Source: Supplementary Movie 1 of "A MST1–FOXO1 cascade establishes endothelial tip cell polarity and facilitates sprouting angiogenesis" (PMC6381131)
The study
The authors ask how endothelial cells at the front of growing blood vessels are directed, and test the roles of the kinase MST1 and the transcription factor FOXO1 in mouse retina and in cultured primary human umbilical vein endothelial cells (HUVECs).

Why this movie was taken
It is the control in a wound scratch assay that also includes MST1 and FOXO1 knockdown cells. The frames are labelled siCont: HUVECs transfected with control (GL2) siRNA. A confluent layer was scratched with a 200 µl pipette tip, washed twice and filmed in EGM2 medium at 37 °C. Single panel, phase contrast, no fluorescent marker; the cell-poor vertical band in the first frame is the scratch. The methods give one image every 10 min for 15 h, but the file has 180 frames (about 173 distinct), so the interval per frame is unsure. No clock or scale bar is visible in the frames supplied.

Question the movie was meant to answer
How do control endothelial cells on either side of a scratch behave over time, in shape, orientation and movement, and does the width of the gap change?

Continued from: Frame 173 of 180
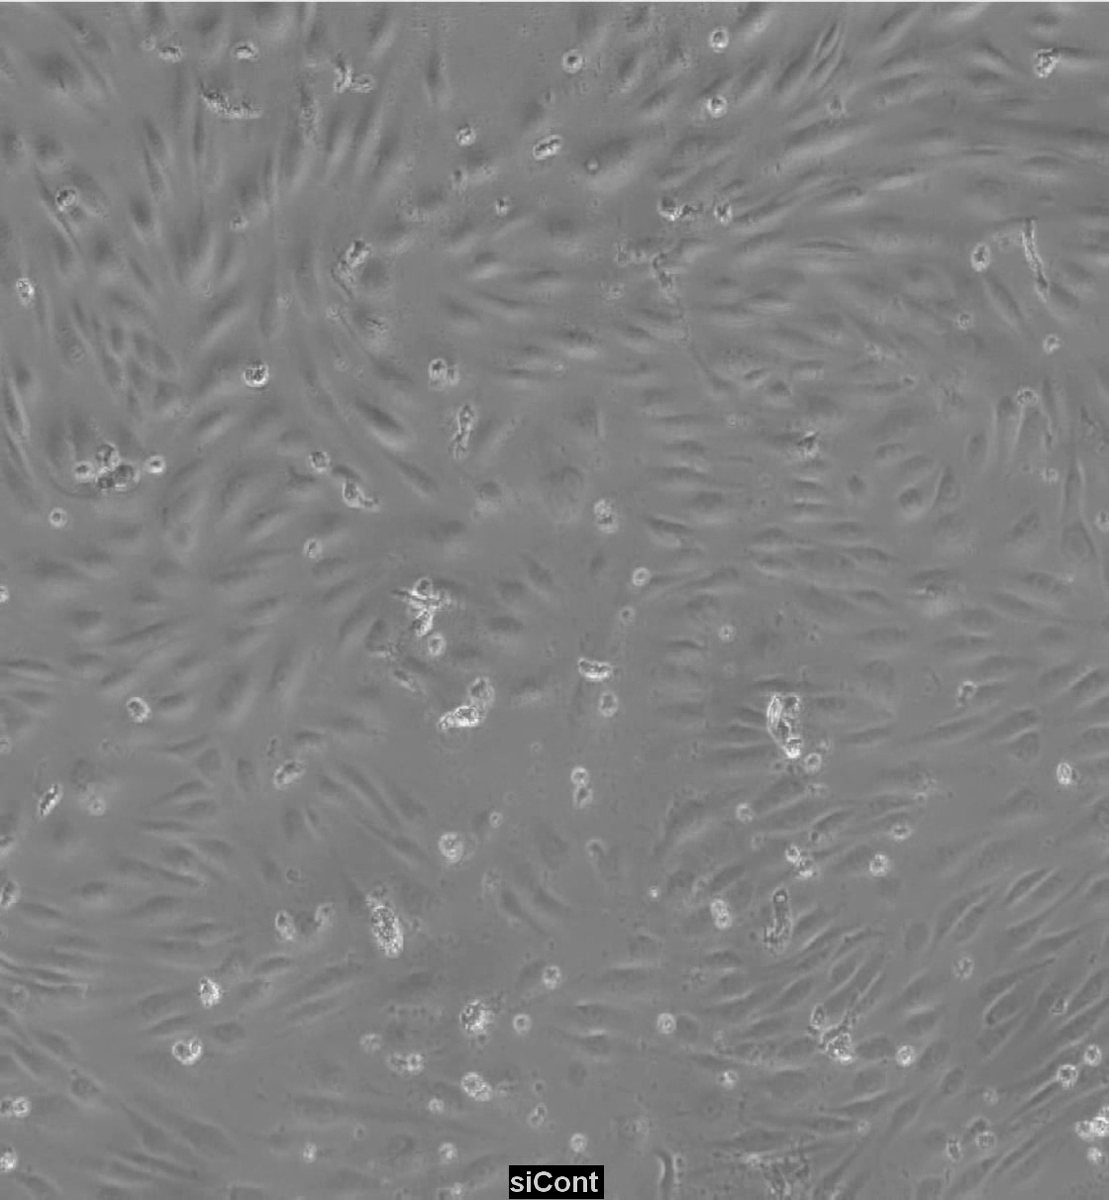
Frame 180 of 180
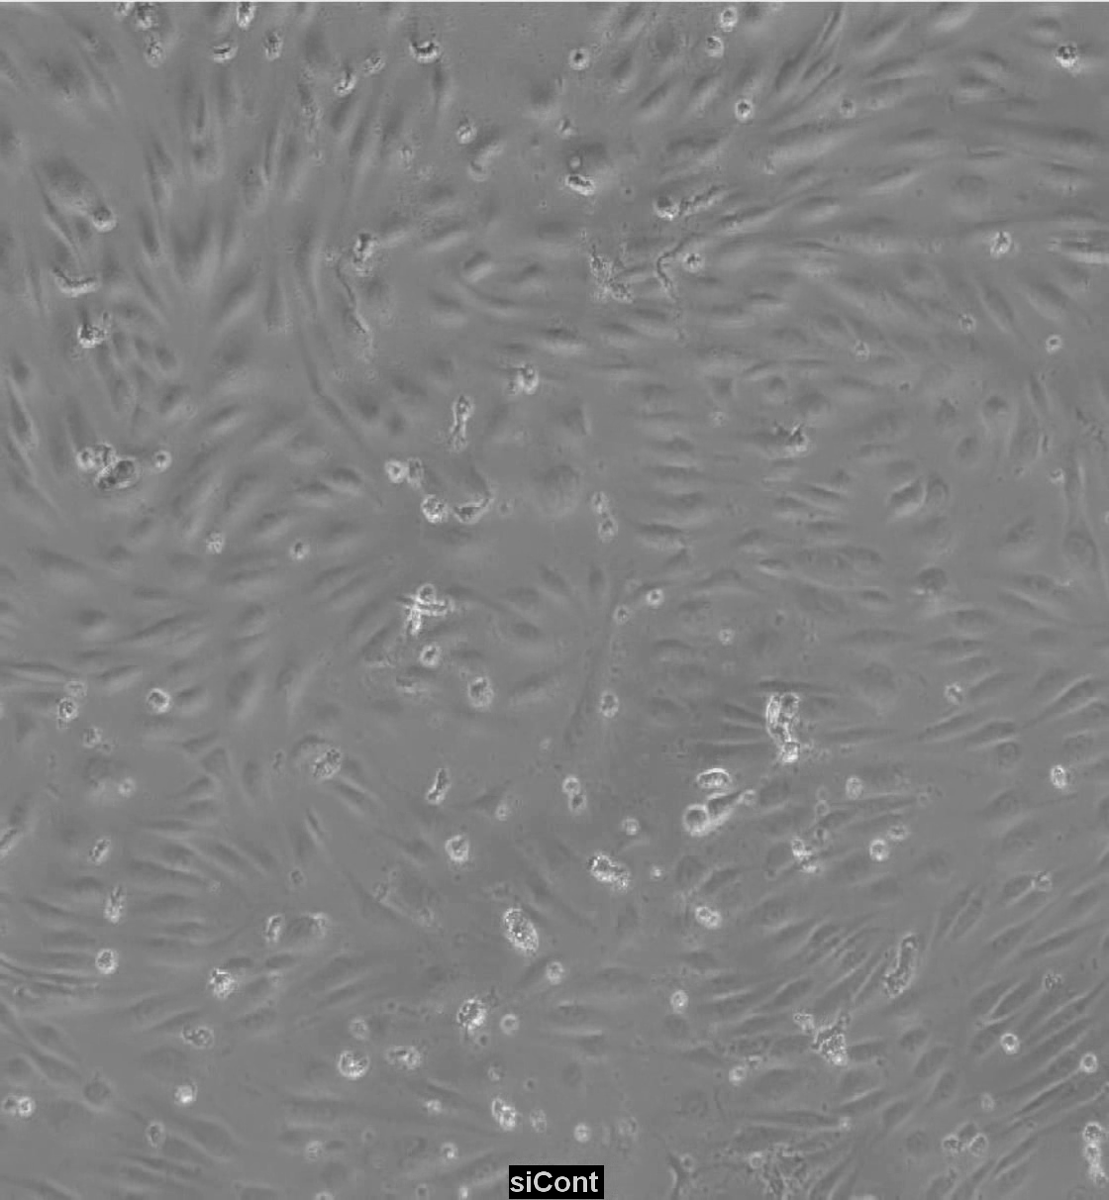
The wound ends this movie almost fully covered, with its edge cells still polarising and rounding. A narrow cell in the middle gap, near the right front, becomes longer and more distinct along the scratch instead of heading across it, so even late in closure free space permits elongation without setting direction.

At the lower right front, where a flat, dark cell had lain, a phase-bright, elongated cell appears, then becomes rounder at one end while keeping a tapered tail. This may be mitotic rounding with attachment still holding one side, but detachment or arriving debris is possible, and no daughters are seen.

Over the whole movie, control cells closed the upper-middle wound first, as a connected front, with scouts ahead and divisions inside the sheets and later in the gap. Lower down, thin, spread cells now occupy most of the former gap, leaving only small patches that phase contrast cannot tell from very flat cells. The deep left cells largely keep their old alignment, whereas the deep right bundle has mostly fanned out and lost its cells. Directed migration is thus collective but uneven; this panel alone cannot show what MST1 or FOXO1 contributes.

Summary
A confluent endothelial sheet is held in place by VE-cadherin junctions and crowding. In other wound assays, a free edge triggers Rac-driven protrusion, and junctions pass the pull to followers. The file holds 91 distinct images, each shown about twice, which is what one image every 10 min for 15 h gives; so a file frame is about 5 min.

The control cells first re-spread (frame 13, about 1 h), then advanced as connected fronts from both sides (36–61, about 3–5 h). Movement began near the edge and reached several rows back by frames 49–75. Bare area was roughly half its starting value by frame 75 (about 6 h), under a third by 125 (about 10 h) and about a seventh by 151 (about 12.5 h). Single cells stepped ahead from frames 88–99, turned or paused, and one crossed mid-gap and re-spread beside the opposite margin by frame 141. The upper-middle wound was nearly closed by then (about 12 h). The rest kept filling, more slowly as little bare area was left. By frame 180 the former gap is almost wholly covered, with only small patches possibly bare.

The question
This movie answers most of the question for control cells. The gap narrows until little is left: compare frames 1, 75, 125, 151 and 180. Closure is uneven: the upper right front leads, the lower left also advances, and the debris-laden lower right lags. Margin cells flatten, broaden and lengthen, and many right-hand cells come to lie across the wound (75, 125). Others lie obliquely or along it, so orientation is mixed. Migration is mainly collective, with a few scouts.

The answer is partial on absolute speed, because there is no scale bar, and on polarity, because phase contrast shows neither junctions nor a front-rear marker. Without the knockdown panels, nothing here assigns a role to MST1 or FOXO1.

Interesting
First, scout cells leave the front but wander (99–125). Junctional contact may stabilise direction more than it starts movement. I am fairly sure of the behaviour, unsure of the cause. Sparse nuclear labelling with VE-cadherin imaging, or VE-cadherin blockade, could test whether persistence falls on detachment.

Second, divisions occur inside the sheets from about 6 h (frames 65–71, 93–99, 119–131) and then also at the edge and in the gap (141–159, about 12–13 h). Relief of crowding might permit cell-cycle entry, but EGM2 alone could too. I am confident of several of these events, not of their cause or of a change in rate. A FUCCI reporter would map cycle entry against density; blocking proliferation would measure its contribution to closure.

Third, a deep right bundle lies along the cut through frame 151, although fanning out from about 133, and by 180 only a few such cells remain. Cell alignment may resist guidance until tension or loosening arrives. This is speculative; orientation maps with traction microscopy, on sheets with patterned starting alignment, could test it.

